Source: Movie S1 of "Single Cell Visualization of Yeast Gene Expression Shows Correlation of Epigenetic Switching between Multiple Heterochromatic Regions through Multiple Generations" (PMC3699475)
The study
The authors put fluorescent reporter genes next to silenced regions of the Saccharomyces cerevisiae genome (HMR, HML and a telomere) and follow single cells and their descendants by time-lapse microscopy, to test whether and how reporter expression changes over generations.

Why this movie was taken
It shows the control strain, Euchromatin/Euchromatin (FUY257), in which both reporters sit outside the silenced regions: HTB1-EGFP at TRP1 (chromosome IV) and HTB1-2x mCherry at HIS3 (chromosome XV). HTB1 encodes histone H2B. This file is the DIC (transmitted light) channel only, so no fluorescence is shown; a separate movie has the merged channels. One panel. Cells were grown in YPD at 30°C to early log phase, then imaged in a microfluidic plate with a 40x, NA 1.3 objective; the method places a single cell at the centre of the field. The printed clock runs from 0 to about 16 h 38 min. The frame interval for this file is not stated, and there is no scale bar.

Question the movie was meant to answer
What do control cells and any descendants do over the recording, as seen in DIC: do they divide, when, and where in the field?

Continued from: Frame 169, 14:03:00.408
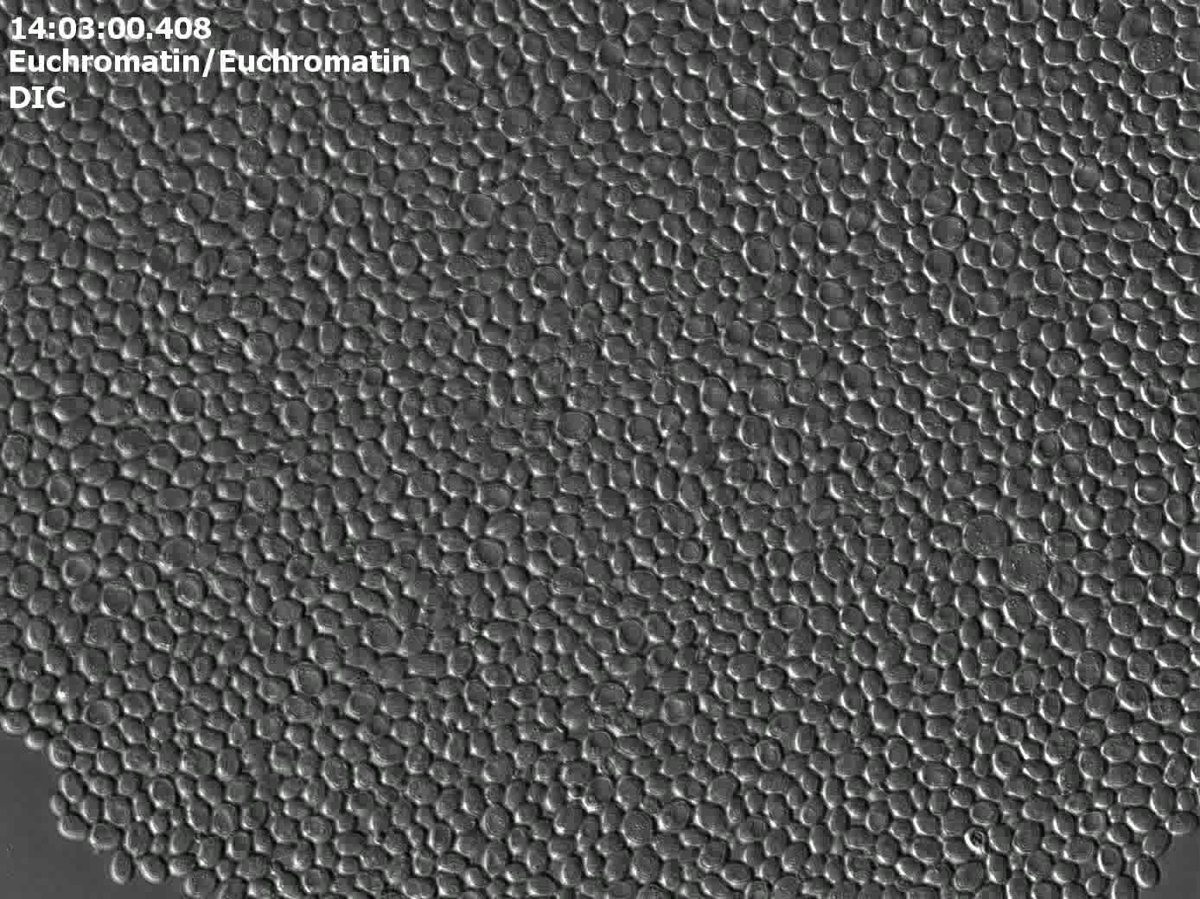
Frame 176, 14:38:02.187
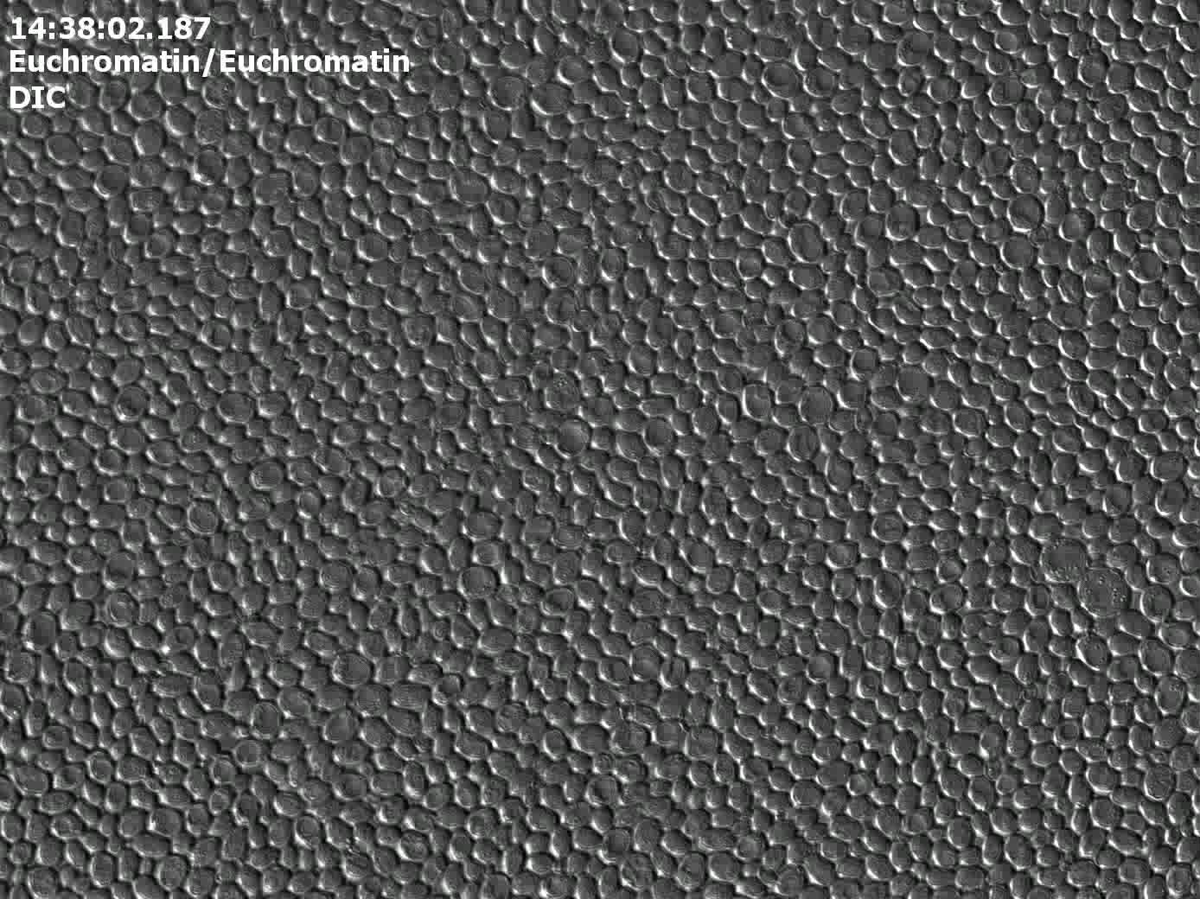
The clone keeps growing by division throughout its interior, and it now fills the whole view: cells close over the last open medium at the lower left by about 14:28. With no margin left, internal landmarks must report the rate. The refractile body moves about 11 to 13% farther from the stalled mother and bud between 14:03 and 14:28, when it is last seen, against the 12% or so expected. Across the whole view, cells spread by about 36% in area in 35 minutes, a doubling of 80 minutes, so there is still no sign of nutrient limitation. If hidden cells keep pace, the clone holds roughly 3,200 to 3,300 bodies. The spreading is becoming directional, about 20% along the long side of the view against 14% across it.

The stalled mother and its bud drift outward by two to three cell widths without separating or budding again. Bright granules inside them shift position between images. Mobile granules in an enlarged vacuole, known in yeast, could explain this, but do not show whether the cells are alive.

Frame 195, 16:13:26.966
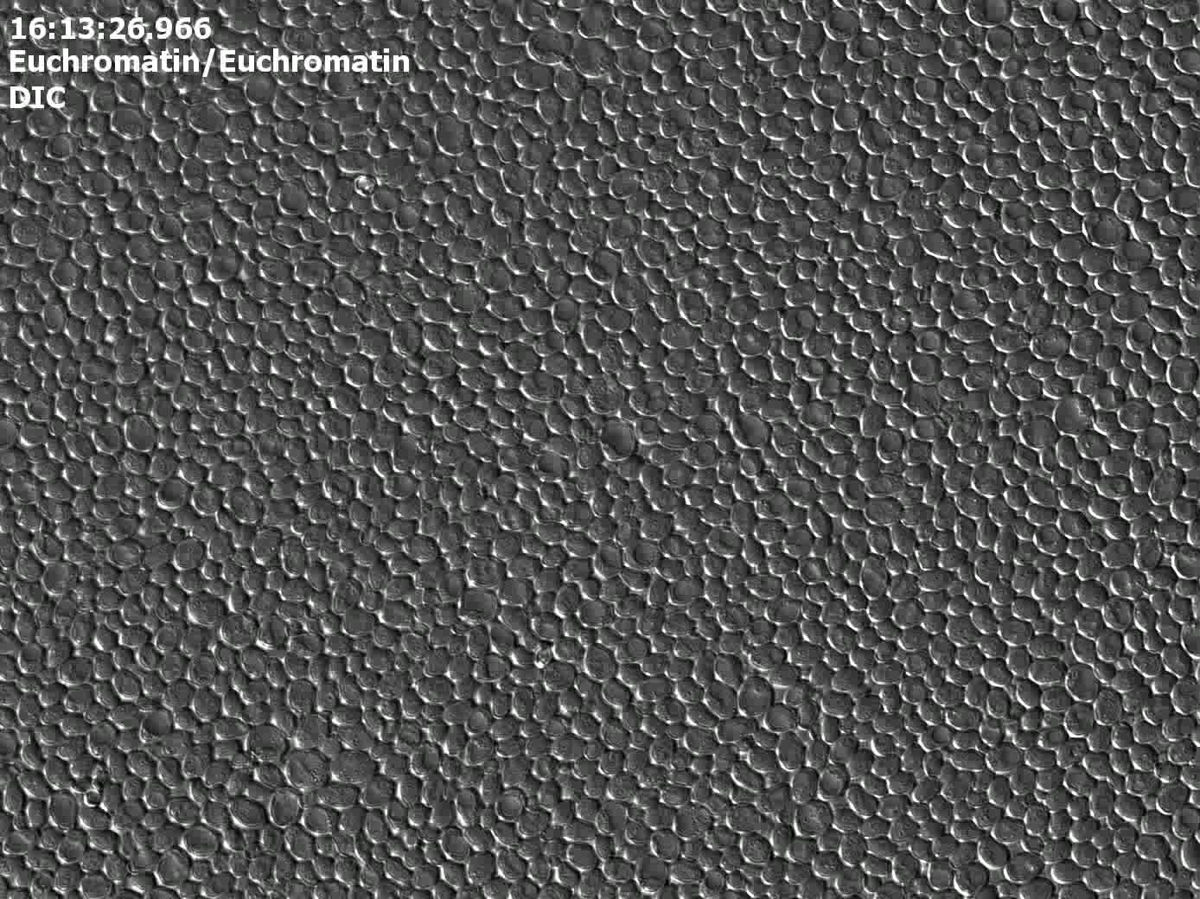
The clone goes on expanding from within, exporting its surplus cells from a view that was already full, but its growth now begins to slow. Cells across the view spread at the established rate, doubling in about 80 minutes, until about 15:28; afterwards the doubling time lengthens to nearly 100 minutes. Packing stays similar and the visible number of nuclei in the companion movie is nearly constant, so looser packing does not explain the earlier spread. Nutrient depletion or pressure in a crowded chamber could slow the cycle; growth out of the layer could also hide part of it.

Expansion is increasingly directional: over the 95 minutes tissue stretches by about 70% along the long side of the view but only 25% across it, probably toward whichever side resists least.

The stalled mother and bud leave the view between 15:08 and 15:23, still joined more than five hours after that bud appeared. In the companion movie at 14:43 they still held one oversized nucleus. Other work shows that one unrepairable DNA break can keep the yeast checkpoint active for about a dozen hours (PMC9520983), so a damage arrest is possible but untested here. With hidden cells matching the visible ones, the clone would hold roughly 7,000 bodies, an extrapolation.

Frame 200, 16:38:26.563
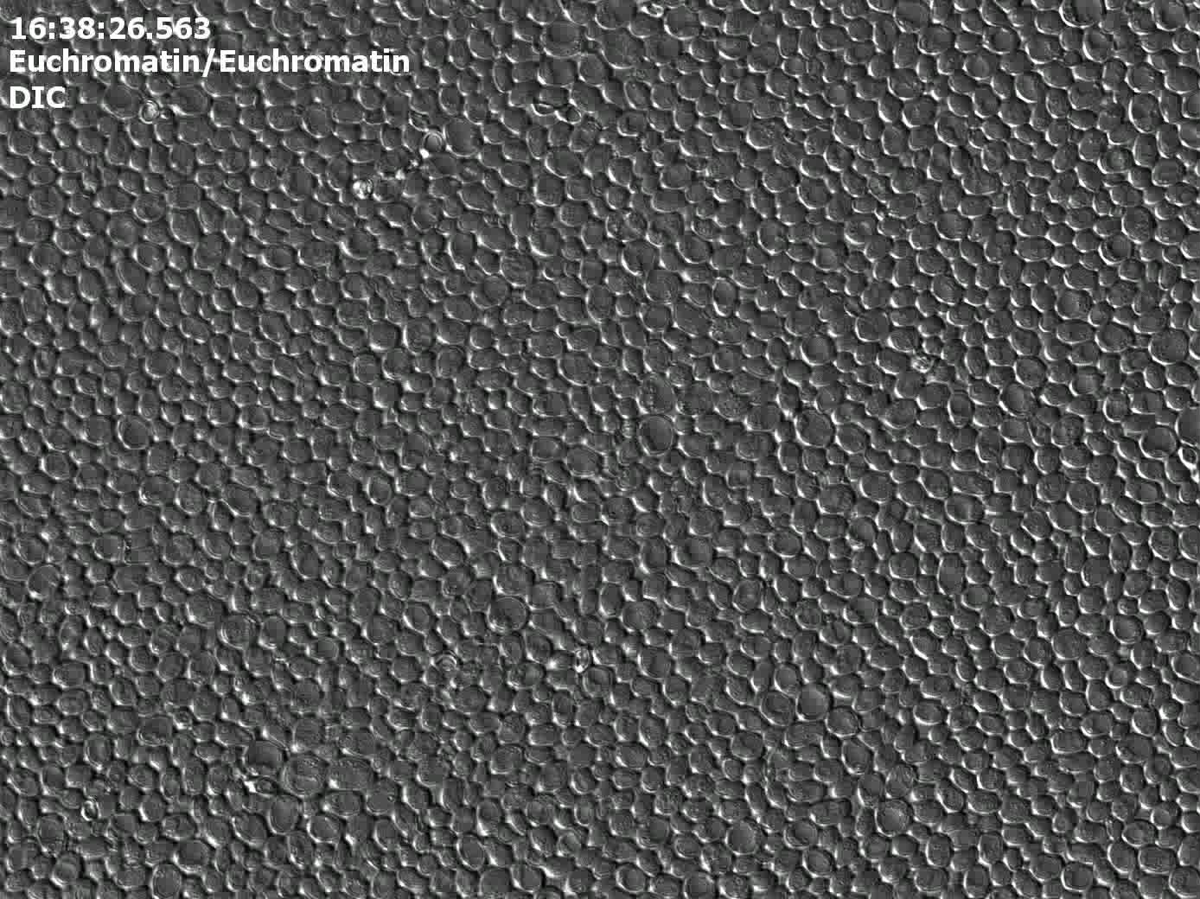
The clone still expands from within at the end of the recording, but more slowly and unevenly. Cells across the view spread by about 14% along its long side in 25 minutes but by less than 3% across it. Area therefore grows about 17%, a doubling of roughly 110 minutes, against the 24% expected from the earlier 80. A large cell near the middle drifts just over one cell width, while one far to the right travels about four, so cells probably slide toward wherever the surrounding colony or chamber resists least. Nutrient limitation, mechanical pressure or growth out of the layer could each account for the slowing; DIC does not separate them. If hidden cells behave alike, the clone holds roughly 8,000 bodies.

Packing stays similar, so surplus cells must still leave the view. Several irregular refractile bodies, the first present by 16:13, multiply from 16:18 onward, some carried along with their neighbours. They could be lysing cells, debris, or cells squeezed out of the layer as pressure builds. Individual buds are too crowded to time.

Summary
Budding yeast multiply by building a daughter at one cortical site, dividing the nucleus and separating, after which both cells rebud. A founding pair, a larger oval mother and its smaller round daughter with nuclear division already complete, lay near the centre at 0:00. The mother budded again at about 0:20 to 0:25; the round daughter grew unbudded until about 1:35, when both budded. About 7 bodies existed at 2:46, 13 to 14 at 4:00, roughly 200 at 9:07 and 500 to 550 at 11:02, a doubling about every 75 to 85 minutes. Buds of all sizes coexisted, so cycles were out of phase. Interior cells grew too, pushing neighbours outward in a mostly single layer, so nutrients were probably not limiting then. The clone outgrew the top of the view from about 11:27 and filled the view by about 14:28. It kept doubling in about 80 minutes until about 15:28, then slowed to nearly 100 and finally about 110 minutes, while expansion became strongly directional. DIC shows nothing about the reporters.

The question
Largely yes. The control cells divide repeatedly, starting near the centre and continuing throughout the clone, and relatives stay together as it expands. The frames at 0:00, 1:30, 9:07 and 11:02 show this best. Later, the advancing margin and the spreading of cells throughout the view show interior as well as rim growth. Bud emergence can be timed for the first rounds and for some rim buds, but DIC resolves neither mitosis nor cytokinesis; the nuclei in the companion movie were needed to assign the first bud to the oval cell. Crowding hides most pedigrees from 9:07. Once cells leave view, total counts are extrapolations, although the local growth rate can still be read from how cells move apart.

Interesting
One cell stalls. A large rim cell began a bud at about 9:37 that outgrew it, and mother and bud stayed joined until they left view after 15:08, while neighbours kept multiplying. The companion movie shows one oversized nucleus in the bud with an H2B strand into the mother from 12:02 to 14:43. I am fairly sure of the failed nuclear division, unsure of the cause: a DNA-damage or spindle checkpoint, or entangled chromosomes. A Rad52 focus marker, a spindle marker and continuous nuclear imaging would separate these.

Rim notches open and close within minutes to tens of minutes as neighbours slide. Growth pressure probably overcomes weak adhesion; I am moderately sure. Tracking every cell, with altered wall adhesion or chamber height, would test this.

Late growth slows and stretches mainly along one axis, and irregular refractile bodies appear, mostly from 16:18. I am fairly sure of the slowing within the layer, but not whether nutrients, confinement or growth out of the layer cause it. Faster medium flow, varied chamber geometry, z-stacks and propidium iodide would separate these.

